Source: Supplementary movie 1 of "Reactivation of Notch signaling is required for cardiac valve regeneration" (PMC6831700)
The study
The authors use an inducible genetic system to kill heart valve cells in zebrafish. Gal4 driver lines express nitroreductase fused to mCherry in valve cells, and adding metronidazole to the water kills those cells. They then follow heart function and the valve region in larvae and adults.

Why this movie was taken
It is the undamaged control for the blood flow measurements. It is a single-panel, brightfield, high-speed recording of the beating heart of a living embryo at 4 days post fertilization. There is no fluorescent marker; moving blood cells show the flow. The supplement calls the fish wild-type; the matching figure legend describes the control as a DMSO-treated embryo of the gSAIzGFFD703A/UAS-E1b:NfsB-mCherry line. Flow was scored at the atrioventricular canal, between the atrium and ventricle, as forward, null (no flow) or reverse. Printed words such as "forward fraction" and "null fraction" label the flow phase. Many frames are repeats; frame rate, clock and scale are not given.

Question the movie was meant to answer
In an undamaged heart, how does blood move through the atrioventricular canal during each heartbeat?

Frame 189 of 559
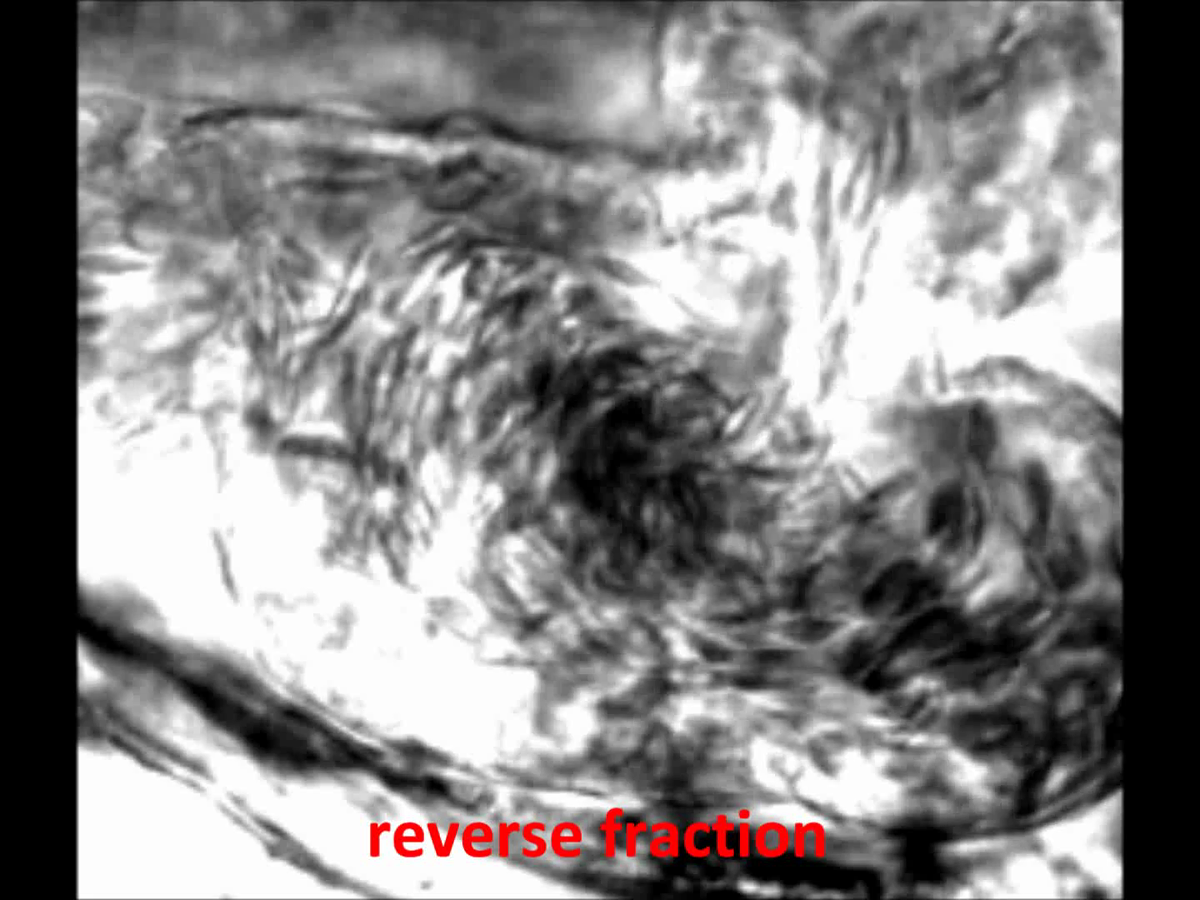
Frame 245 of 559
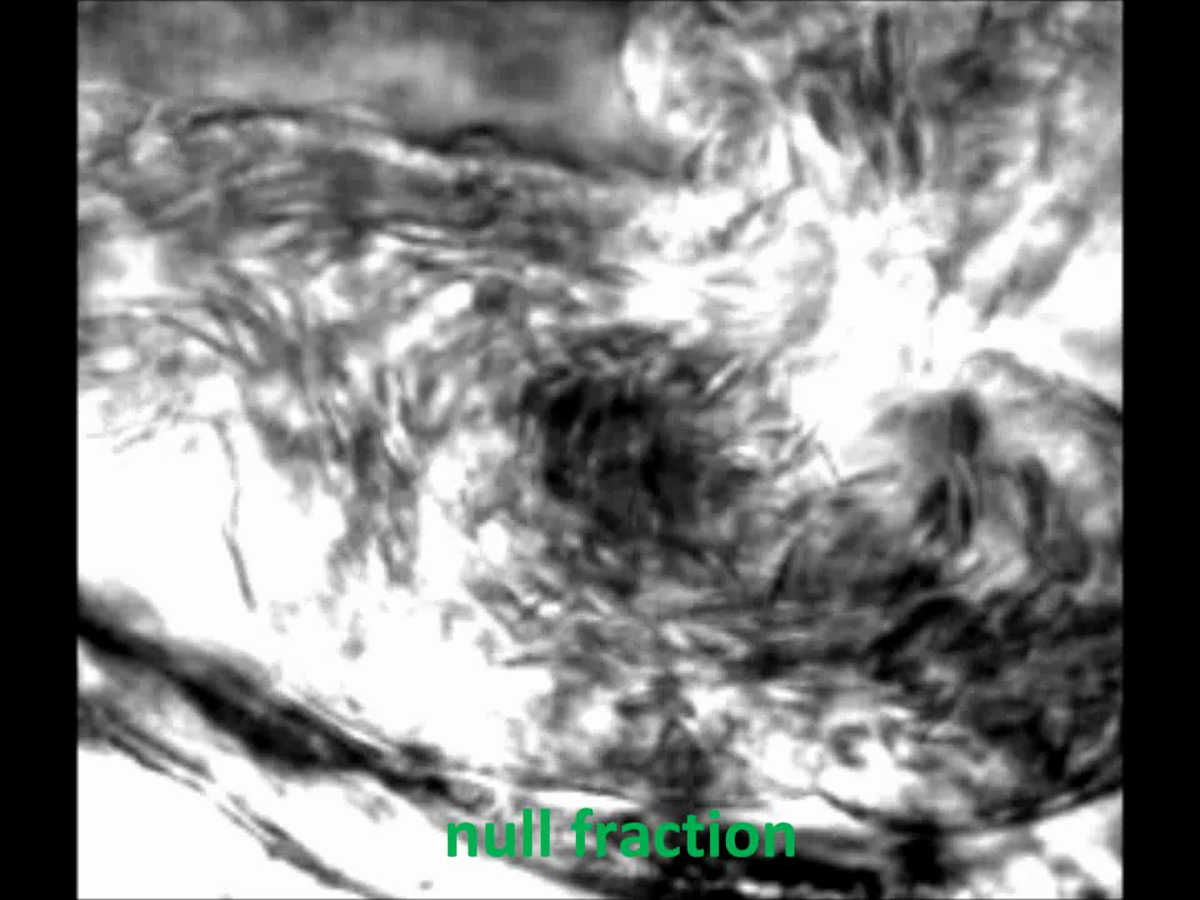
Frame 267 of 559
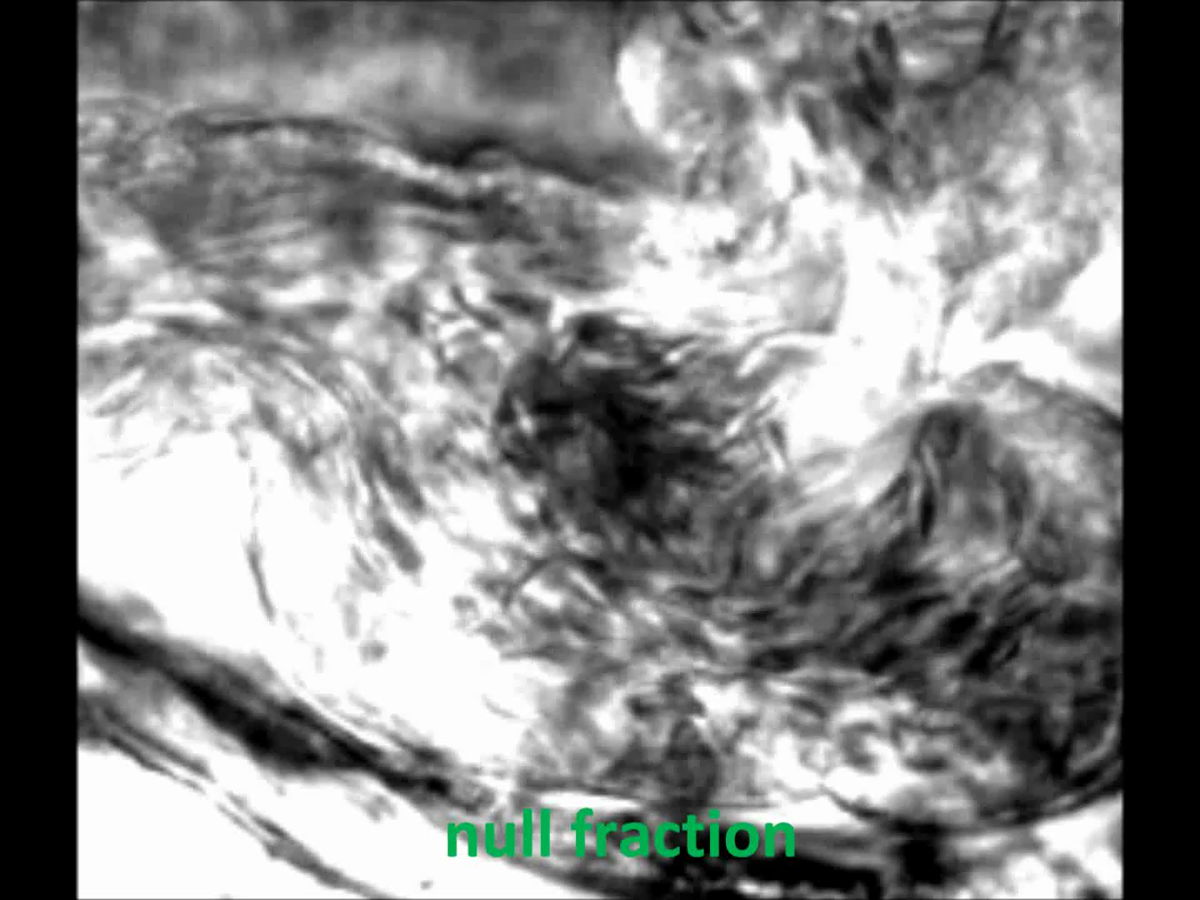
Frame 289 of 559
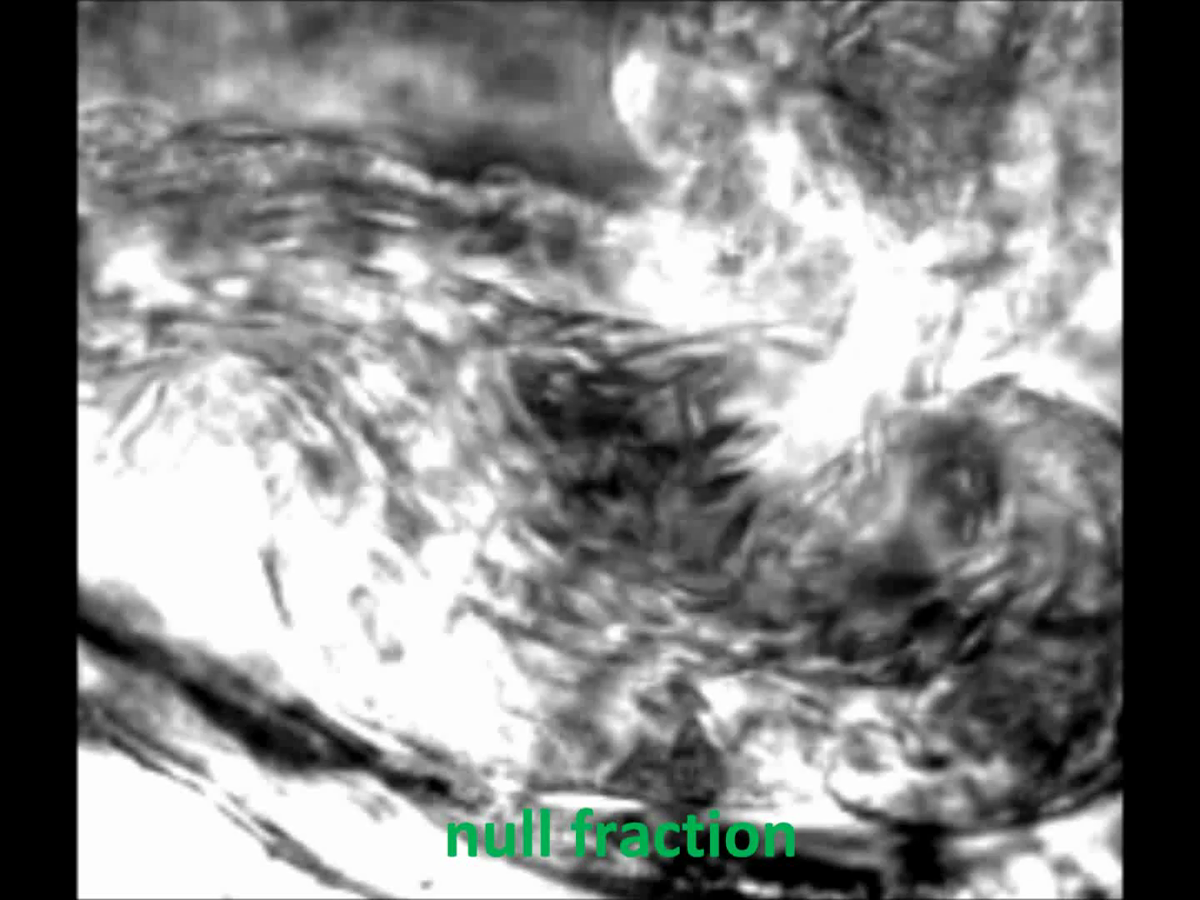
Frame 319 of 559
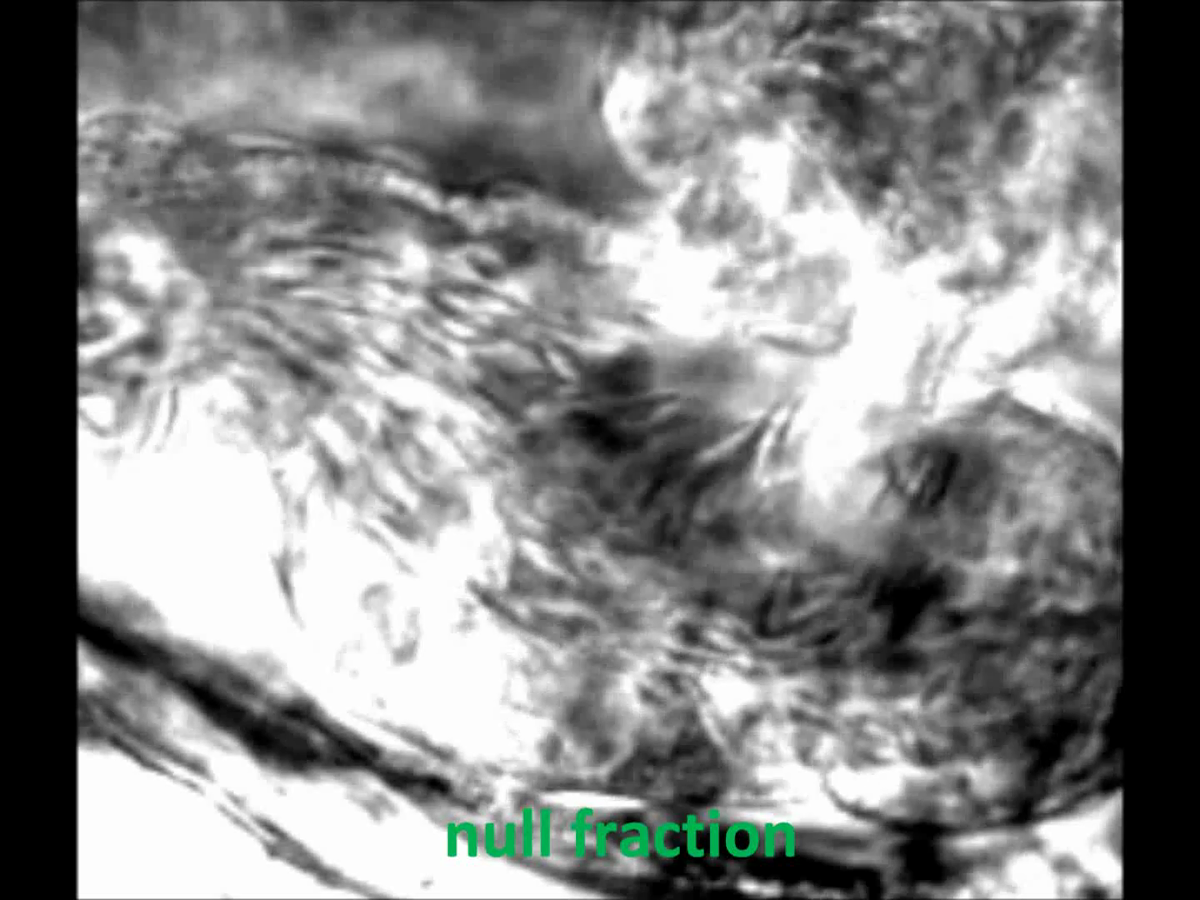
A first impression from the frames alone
A thin double-contoured strand stands up as flow stalls, spans the canal margin during ejection, then folds flat: candidate leaflet or tether. Seen: short spikes appear on the ventricular rim around 176-192. By 245-272 a fine line reaches down from the atrial-side tissue to meet them. By 287-335 they form an upright structure with two parallel outlines. It bends at 351-367, becomes a hook or loop by 383-399, and lies as a flattened lens against the canal wall at 415-479, fading after about 495. The notes call the leaflets unresolved throughout, but this structure changes shape once per beat in the right place. Inference: it may be a leaflet held under tension while the ventricle is pressurised, or an attachment strand slackening as the shortening wall brings its ends together. It folds while ventricular blood is still leaving, before the canal is scored as open, which a simple open/closed leaflet would not predict and a slackening tether might. Blood cells seen edge-on, or canal wall moving through focus, could also give parallel outlines.

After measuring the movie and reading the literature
Heart canal wall flap rises and folds
In the one heartbeat filmed, a thin double-edged piece of tissue between the two chambers of a young zebrafish heart stands upright as blood stalls and then folds down, most likely canal wall or a young valve leaflet, although a string-like attachment is not ruled out.

Limits first: this is 1 beat in 1 fish and one focal plane. Whether the structure changes shape every beat, what tissue it is, and what folds it cannot be tested in these files.

At the junction between atrium and ventricle, movie 1 contains the structure the first reader described. A line comes down from atrial-side tissue at about frame 248, shows two parallel outlines at 286-331, bends at 342-376, forms a hook at 379-402 and lies as a flat lobe joined to the atrial-wall band until about 480.

Is it blood? Many nearby cells have double outlines, and a sharp lens near (590,385) that could be taken for the flattened strand is probably one: it drifts in and out. The strand behaves differently. One canal blood cell moved about 158 px over frames 301-368; the strand's ends moved tens of pixels over a longer time. It persists and joins wall, so I take it for tissue.

Is it a slackening tether? The evidence is mixed. The tracked span between lower and upper ends rose from 81 px at 308 to 93-95 px, a second pair rose from 57 to 66 px, and the lower end travelled with the ventricular rim. Against this, the upper end approached the rim from 75 to 65 px before returning to 74, and a margin strand in movie 2 shortened from about 75 to 53 px. The upper tracks are weak and leave the visible lobe after about 400. A review states that adult zebrafish lack chordae tendineae. I hold the tether unlikely, not excluded.

The best reading, by inference, is canal wall or an immature leaflet turned as the ventricular rim moves. Two-layered leaflets arising from the canal wall by this age are known, as are leaflets at 96 hpf. Folding before the canal is scored as open is unsurprising if the visible part is wall or leaflet base. Roughly 30% of the region is clipped white for most of the event, so its appearance and fading are not reliable events.

The same fold was found in 0 of 3 other movies opened. A similar margin strand or line is present in 2 of 3; the beat periodicity at 12 dpf is not specific to it. Movie 2 is labelled ablated, but Figure 1's snapshots look exchanged between the two movies while Supplementary Figure 3 agrees with the video legends, so ablation is not tested. The source passages and figures examined score only flow. This is probably ordinary motion of the valve region.

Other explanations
1. Slackening tether: about 8%. For: thin, reaches between two tissues, bends before flow is scored as forward; upper end to rim shortens transiently by 13%; movie 2 strand shortens by about 29%. Against: lower-to-upper spans lengthen; a review states adult zebrafish lack chordae tendineae, while noting trabecular support for major leaflets. Not excluded.
2. Edge-on blood cells: about 5% for the main strand. For: many neighbours have double outlines, and the lens at (590,385) is probably one. Against: persistence, attachment and slower motion, though the comparison rests on 1 tracked cell in movie 1. The spikes at 173-192 could be cells.
3. Different pieces of wall passing through focus or emerging from clipped white, so strand and lobe are not the same material: about 17%. For: clipping, fading after 490, weak upper tracks. Against: continuous lower-end track.

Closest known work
Nearest opened: PMC8794269 (passages read): superior leaflets delaminate from the canal wall between 72 and 80 hpf, are two cell layers thick, were imaged in beating hearts with valve cells compressed differently through the cycle, and tend to fold against the wall in stopped hearts until 80 hpf. Same: thin two-layered tissue folding at the canal wall. Differs: fluorescent; the brightfield strand's timing is not in the passages read. What is left as new is only this strand's time course in one beat.
PMC2773122 (passages read): leaflets evident at 96 hpf in controls; high-speed imaging and retrograde-flow scoring; no strand tracking in the passages read.
PMC4894956 (passages read): motion of cells in the cardiac jelly during contraction at 72 hpf; functional leaflets by 5 dpf.
PMC13025464 (passages read): review; adult zebrafish lack chordae, major leaflets appear supported by trabecular bands.
Scherz et al. 2008, Development, on high-speed imaging of developing valves: seen only as a citation in a check, not opened; the likeliest prior report.

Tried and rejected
First taken for edge-on blood cells after viewing the canal centre; rejected for the main strand after viewing the right-hand margin and tracking. A looped 12 dpf movie was suspected and not supported: one pair 24 stored frames apart differs by 5.8 grey levels, about as much as adjacent stored frames (5.8), and beat-to-beat correlation is 0.48. Thresholded lobe height and area were threshold-dependent. The two blood tracks in movie 2 fell to correlations of 0.47-0.59 and are unreliable. A search for zebrafish chordae gave no larval zebrafish paper.

